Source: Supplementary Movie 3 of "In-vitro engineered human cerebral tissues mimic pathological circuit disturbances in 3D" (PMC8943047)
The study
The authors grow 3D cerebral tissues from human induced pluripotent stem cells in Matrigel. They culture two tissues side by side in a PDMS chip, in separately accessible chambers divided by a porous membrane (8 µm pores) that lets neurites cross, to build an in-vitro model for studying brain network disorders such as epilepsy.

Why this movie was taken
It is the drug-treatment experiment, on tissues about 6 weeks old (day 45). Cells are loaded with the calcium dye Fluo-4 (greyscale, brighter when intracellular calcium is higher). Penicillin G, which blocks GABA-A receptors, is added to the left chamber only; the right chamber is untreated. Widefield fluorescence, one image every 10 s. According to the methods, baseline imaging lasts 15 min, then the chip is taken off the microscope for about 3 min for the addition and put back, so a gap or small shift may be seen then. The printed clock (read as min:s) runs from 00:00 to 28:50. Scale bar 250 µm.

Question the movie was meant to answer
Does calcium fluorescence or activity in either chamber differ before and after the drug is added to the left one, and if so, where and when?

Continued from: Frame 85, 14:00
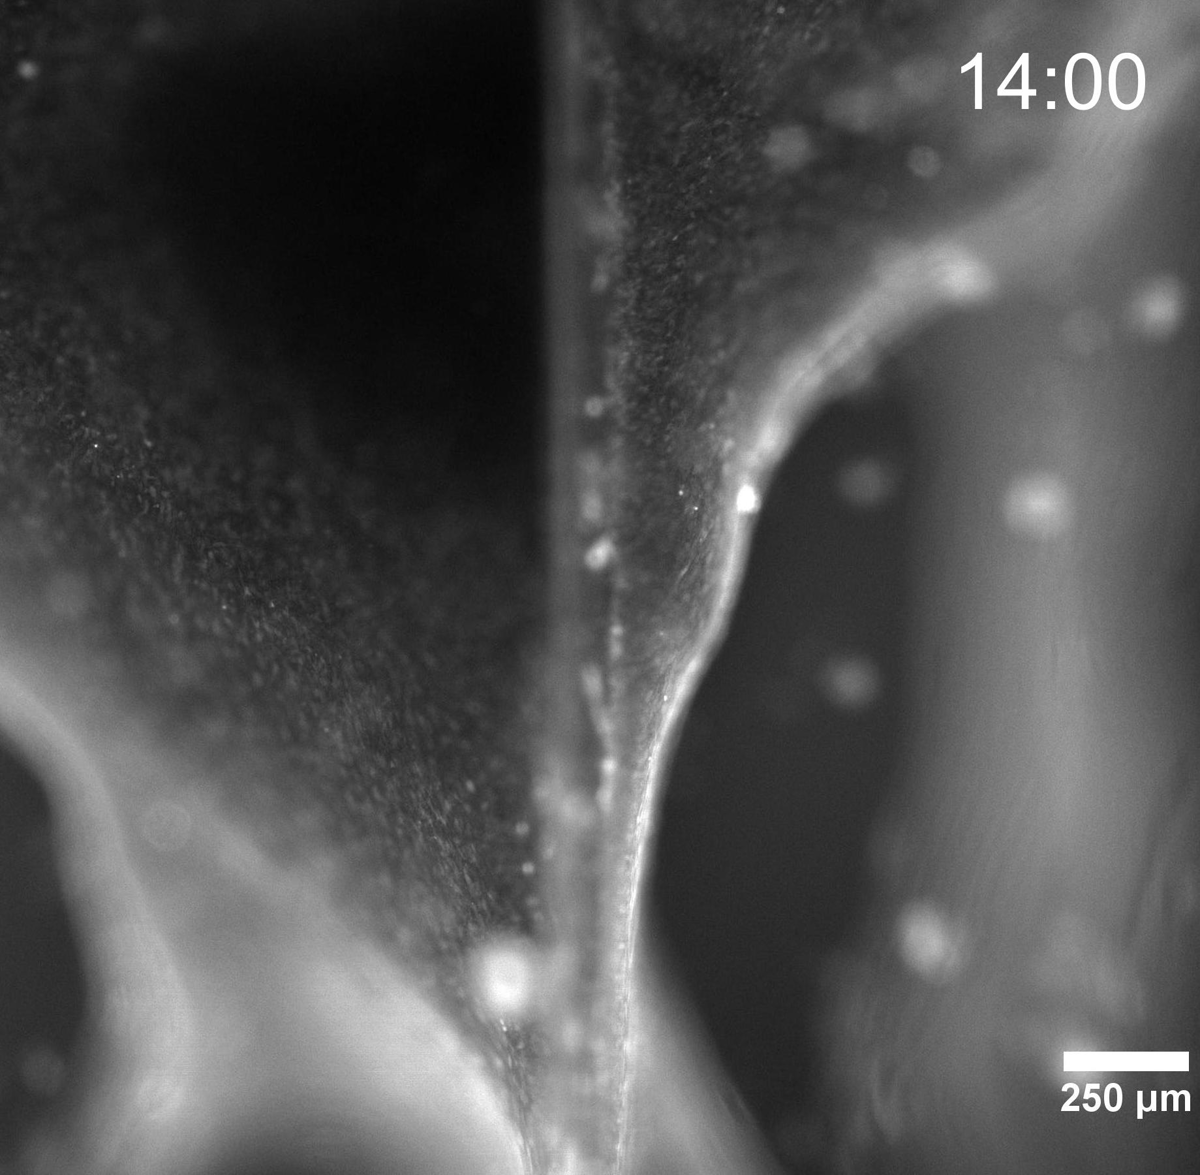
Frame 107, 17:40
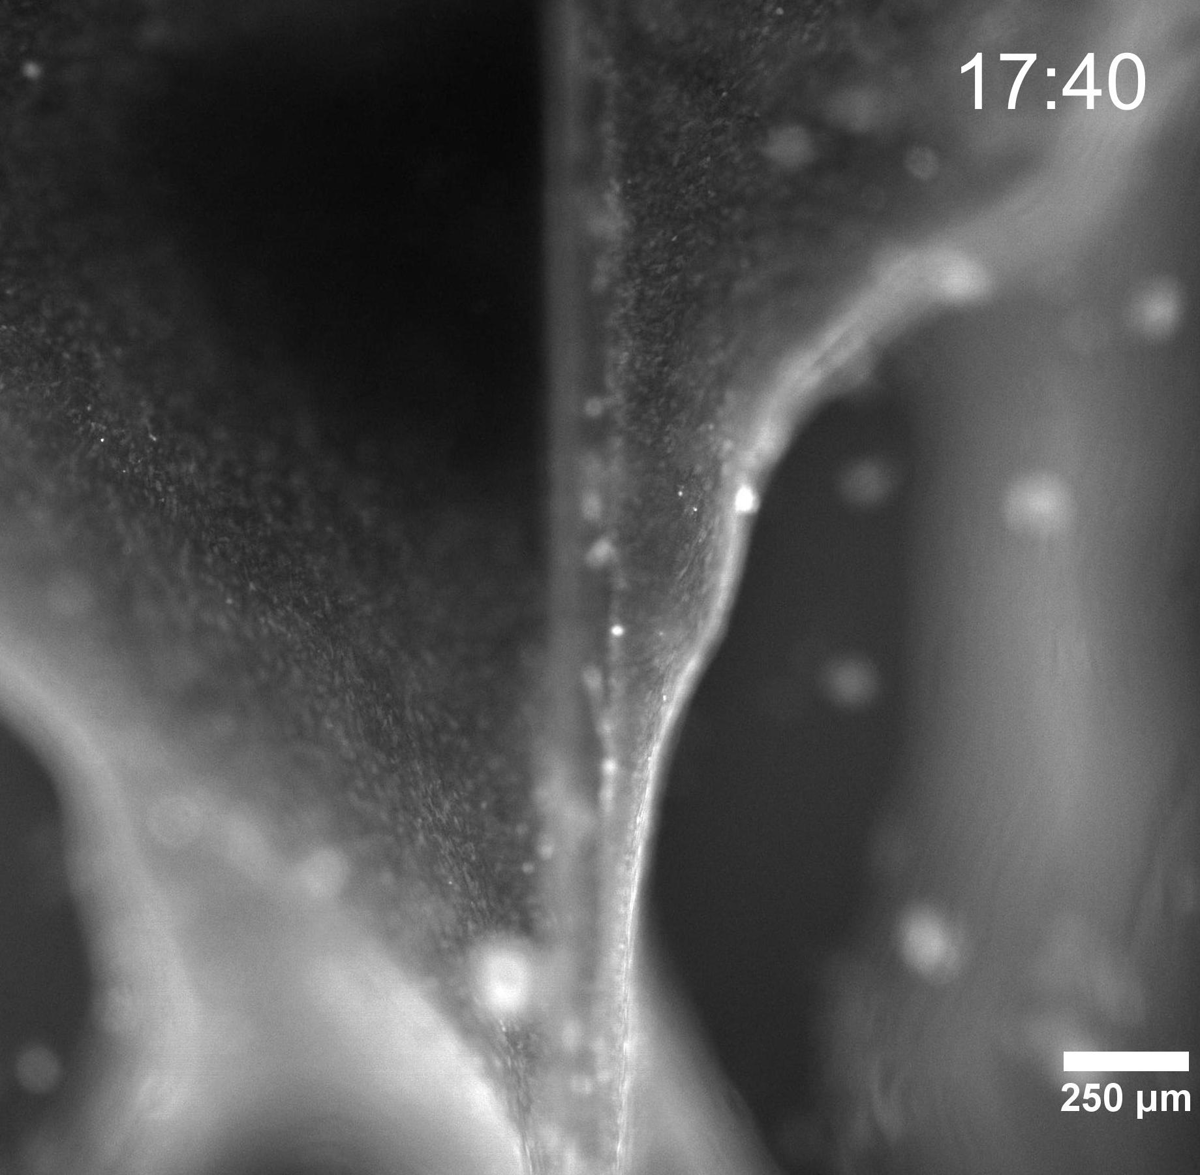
Small groups of cells in the penicillin-treated left chamber are probably raising calcium locally, without recruiting the whole network. The pair beside the membrane keeps pulsing in step, with lit spells from about 14:30 to 15:30, around 15:50, and from 16:40 to 17:30. On the tissue's slope a blurred patch shows at 16:30 and is gone by 16:50, and single cells flash at 14:20 and 16:20. A blurred round body beside the thick lower tissue brightens briefly near 14:50 and 16:10, then again from 17:10 to 17:40.

The left tissue showed only two faint flashes at baseline, so partial disinhibition of small, locally connected groups is plausible. The sheet still creeps upward, by about another 40 µm, and cells moving through focus could mimic some events. Movement explains poorly the pair and the round body, which return in the same places.

The untreated tissue stays steady. Its dense-edge spot has been bright since the first image, fitting an injured, calcium-overloaded cell or stuck debris better than firing. One membrane-band cell flares sharply at 17:40 as another dims, resembling baseline and giving no evidence of spread across the membrane.

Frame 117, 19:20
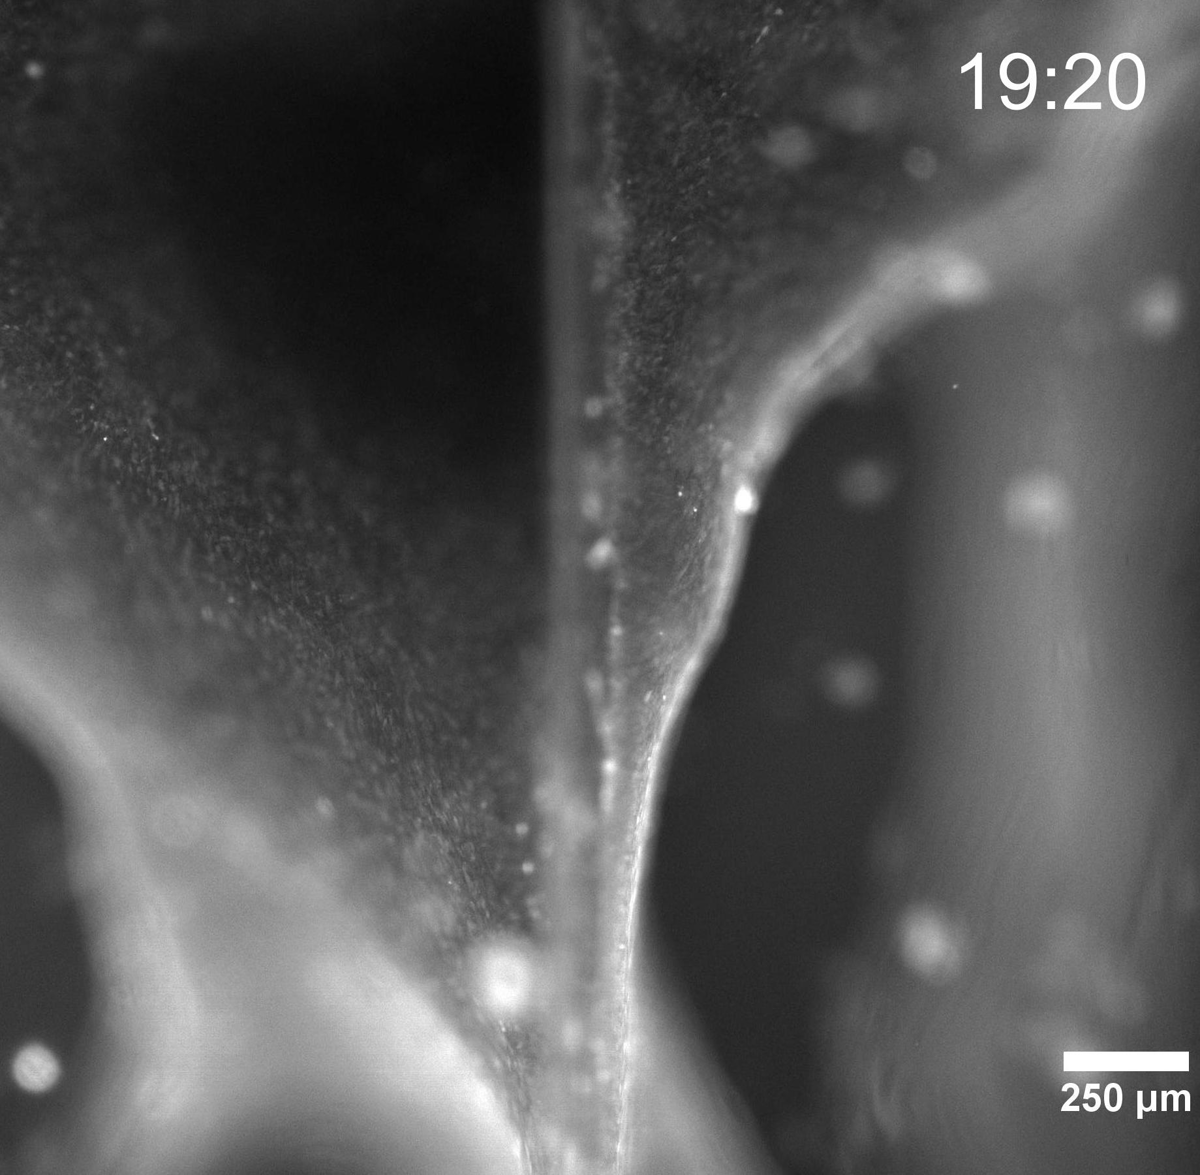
Several cells or small clumps in the penicillin-treated chamber are raising calcium, most alone but one group in step. The pair beside the membrane lights at 18:10 to 18:20, joined at 18:10 by a third cell just below, and pulses again at 19:20. The rest of the tissue is not drawn in.

Elsewhere the rises come one after another. The round body beside the thick lower tissue fades by 18:30. The slope cell that flashed at 14:20 does so again at 18:10, in a single image. A round body at the tissue's lower left edge lights up around 18:30 to 18:50, then fades, and a body in the neighbouring dark space brightens gradually to 19:20. These bodies stay in place, and the last keeps its size as it brightens, so calcium entry or release explains them better than movement or refocusing.

Rises lasting tens of seconds fit slow transients in progenitors, glia or stressed cells at least as well as disinhibited bursting; the shared pulses of the membrane-side group argue for real coupling there. A defocused cell spreads into a broad disc, so the blurred patches on the slope may be single cells.

The membrane-band cell that flared at 17:40 loses most of its rise within 30 s, while the untreated tissue stays steady, giving no sign of spread.

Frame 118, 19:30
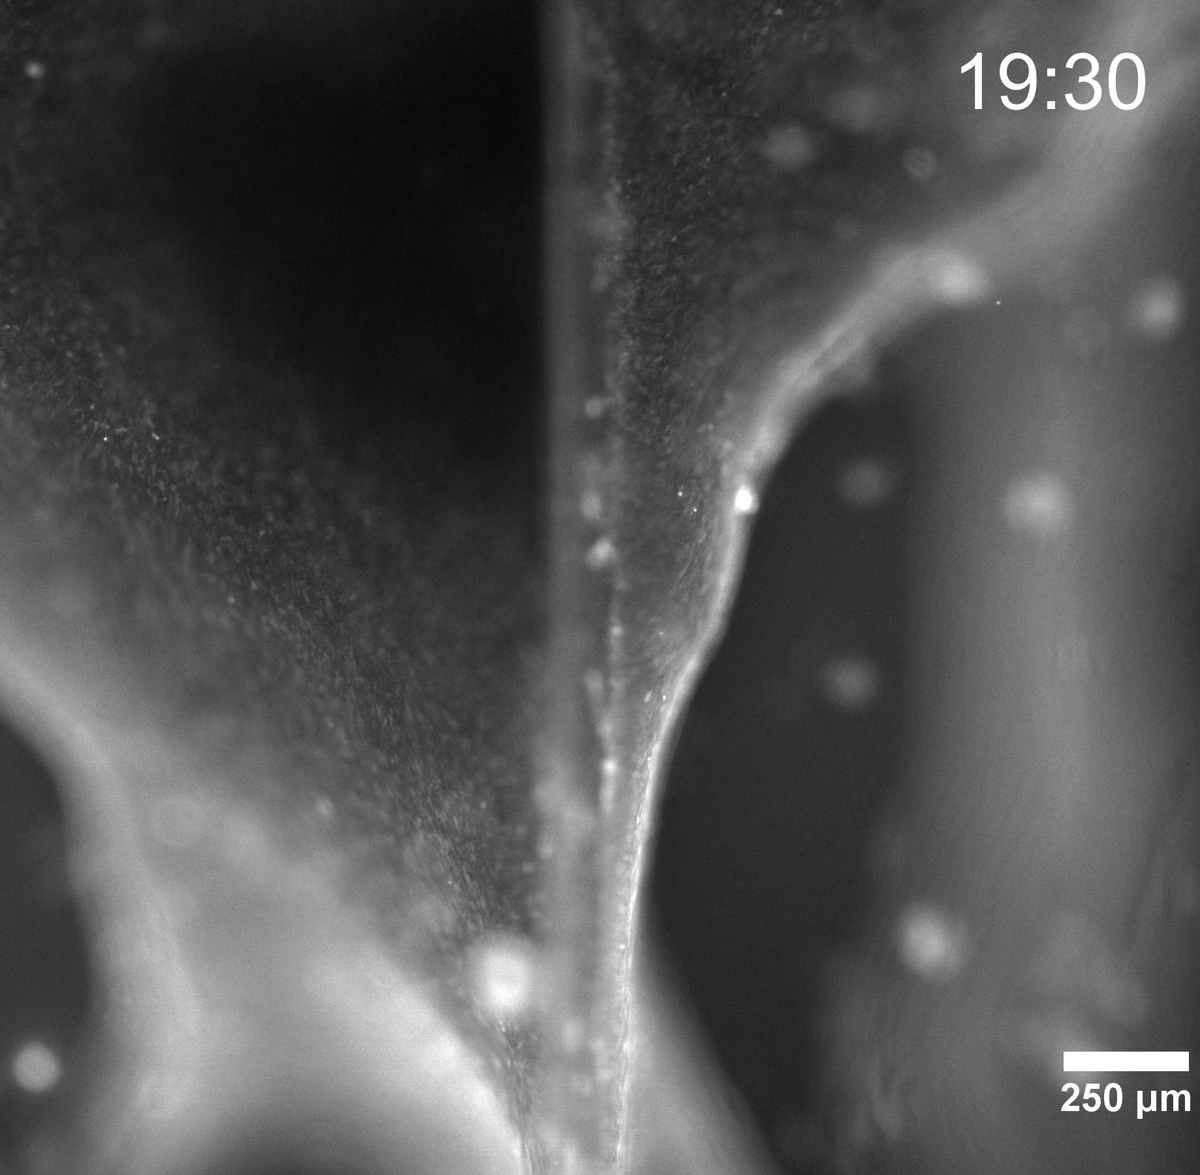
Calcium is probably falling again in the round body in the dark space beside the treated tissue. It reached its brightest at 19:20 after a gradual rise and is clearly dimmer ten seconds later, with the same place and size. Such a fall fits pumps clearing calcium after a slow, self-limited transient, and no neighbouring body joins in.

The pair of cells between the left tissue and the membrane goes dark together, leaving a faint trace. They have now brightened and faded in step many times since about 12:10, while the grain next to them keeps its sharpness. A synchronous end to a shared calcium pulse therefore explains the loss better than the cells being carried off or out of focus. The whole field, untreated side included, dims slightly in the same image; that is a display or illumination step and not falling calcium.

The left sheet otherwise stays quiet, apart from one patch on the thick tissue's lower slope that brightens slightly. The untreated tissue, its dense-edge spot and the membrane-band cells hold steady. Any penicillin effect therefore still appears local, with no spread across the membrane.

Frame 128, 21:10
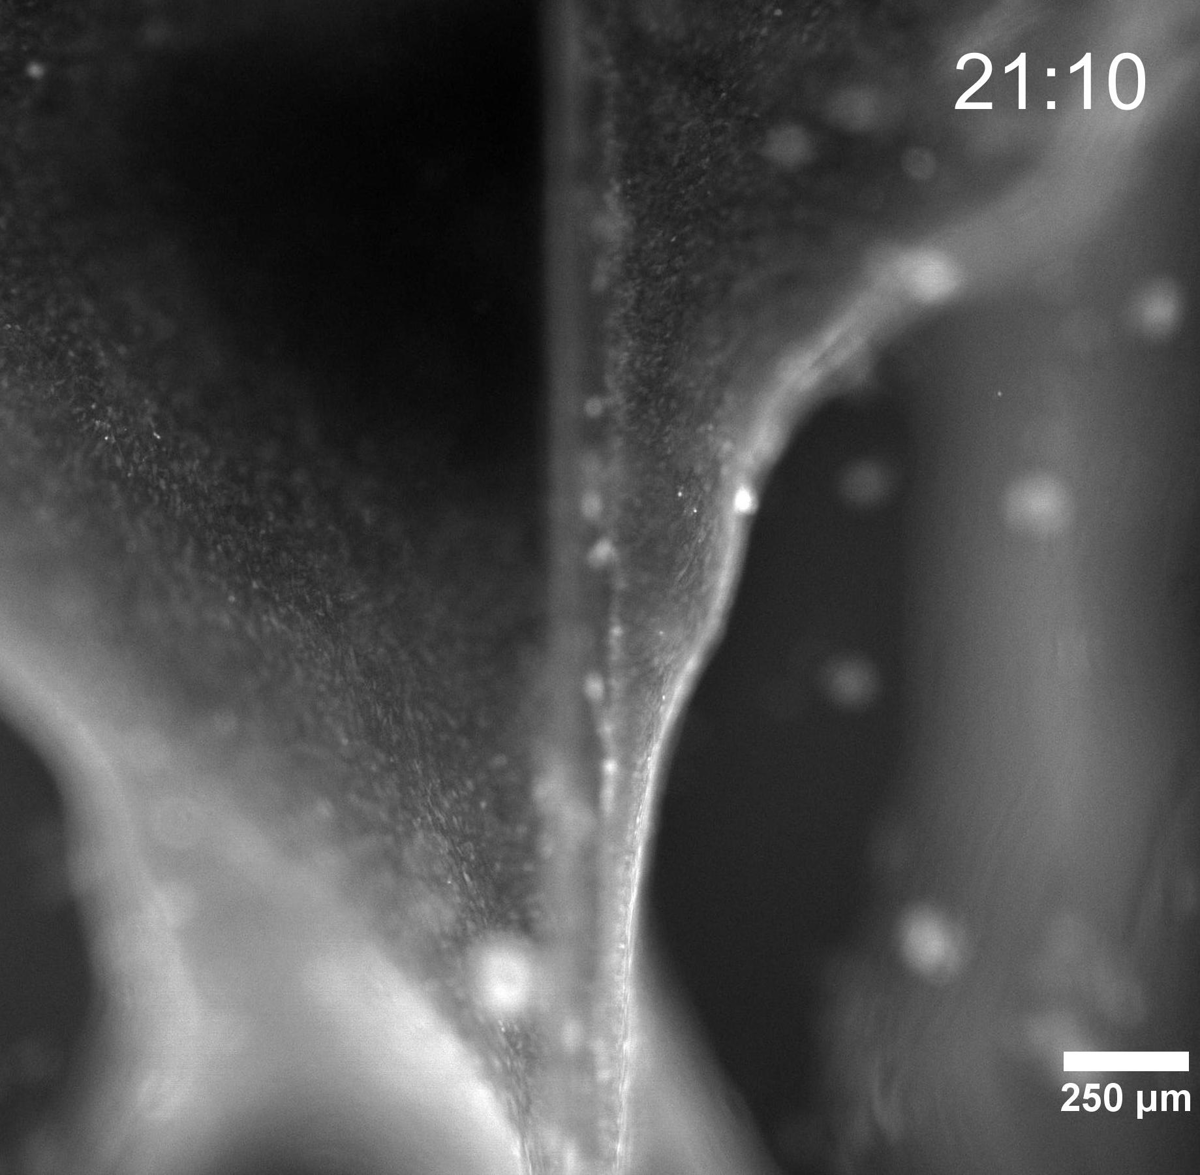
A group of three cells beside the membrane in the treated chamber raises calcium together, at 19:50 to 20:00 and more weakly at 20:40, always in the same places. The lowest one fades first. This is the pair seen pulsing since 12:10 plus the cell that joined it at 18:10, so the group looks functionally linked.

Two neighbouring cells or small clumps along the thick tissue's upper border probably raise calcium in turn. One peaks near 20:00 and is almost gone by 20:20, and another about 110 µm away peaks at 20:30 and fades after 20:40. A slow signal through gap junctions or released ATP, known from progenitors and glia, could link them, but one sequence could be chance. The round body in the dark space completes its fall by 19:50 without moving, supporting a calcium transient.

A blurred patch in the untreated tissue also brightens around 20:20, and a membrane-band cell is lit by 21:10. Neither is timed clearly to the treated side. A bright body on the upper dense edge slides about 50 µm toward the membrane, too fast for cell migration, so it is probably loose material drifting. Neither network is recruited as a whole.

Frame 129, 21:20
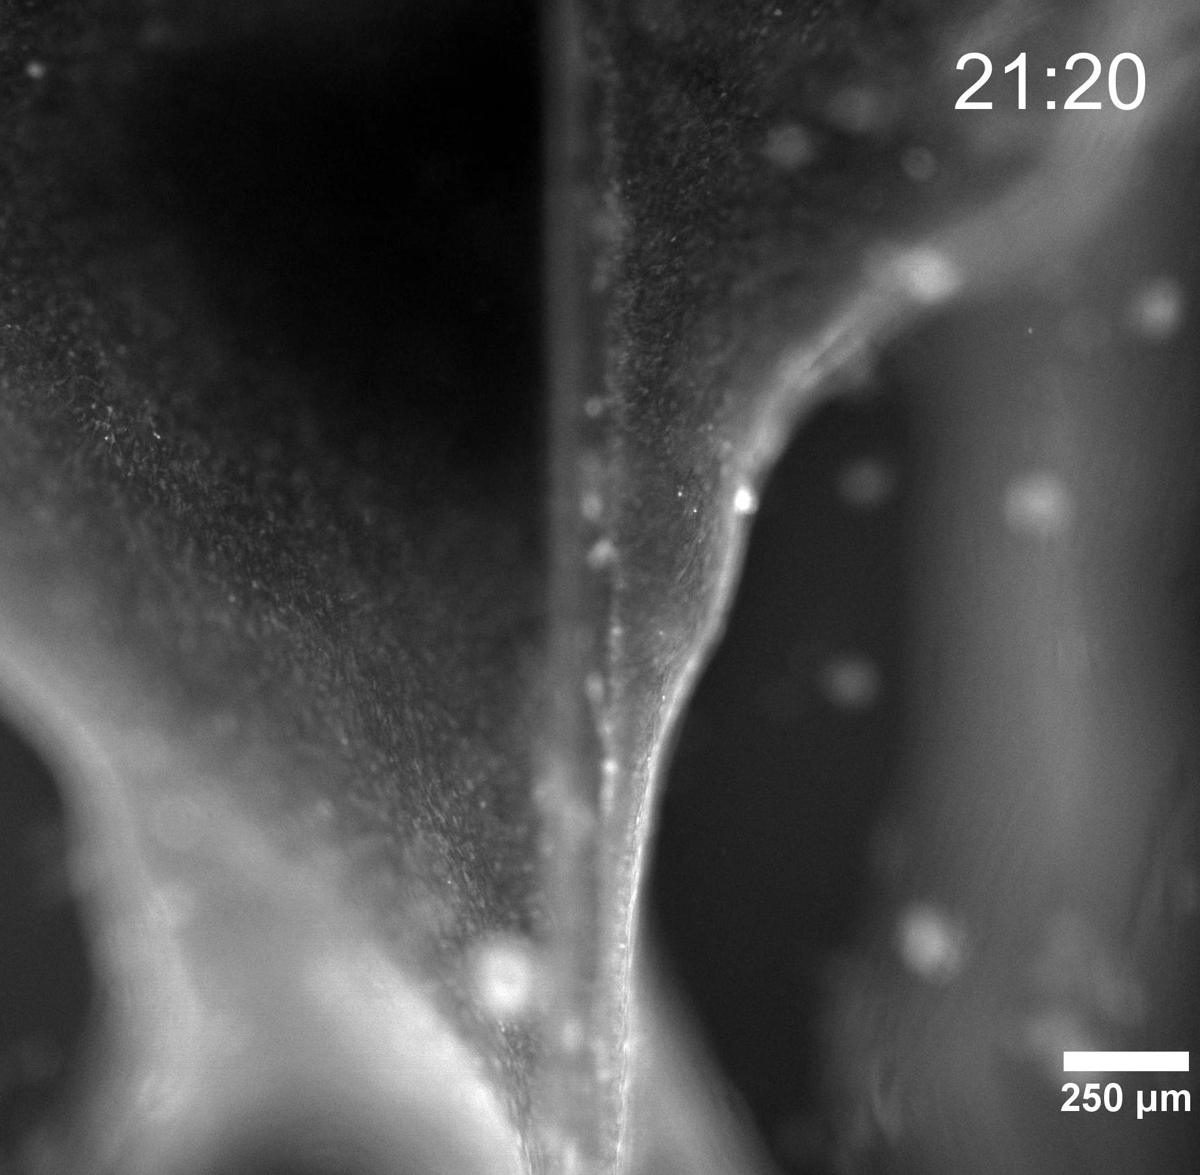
Neither network changes its calcium in these ten seconds. The penicillin-treated sheet keeps the same fine grain and broad glow, and the two slope sites that brightened in turn around 20:00 to 20:40 stay dark, so that sequence has not started a repeating cycle or drawn in more tissue.

The clearest difference is one cell in the lower membrane band, which dims while the brighter cell just below it holds steady. This is probably calcium being pumped out of the cytosol after a brief rise, as in the baseline flares there, though one step this small could be a slight focus change. The untreated tissue and its persistent dense-edge spot are unchanged.

Ten quiet seconds do not exclude firing, since single spikes would fall between images or be lost in widefield blur. They do argue against sustained, network-wide disinhibition at this moment, roughly ten minutes after the chip was handled, and show no spread to the untreated side.

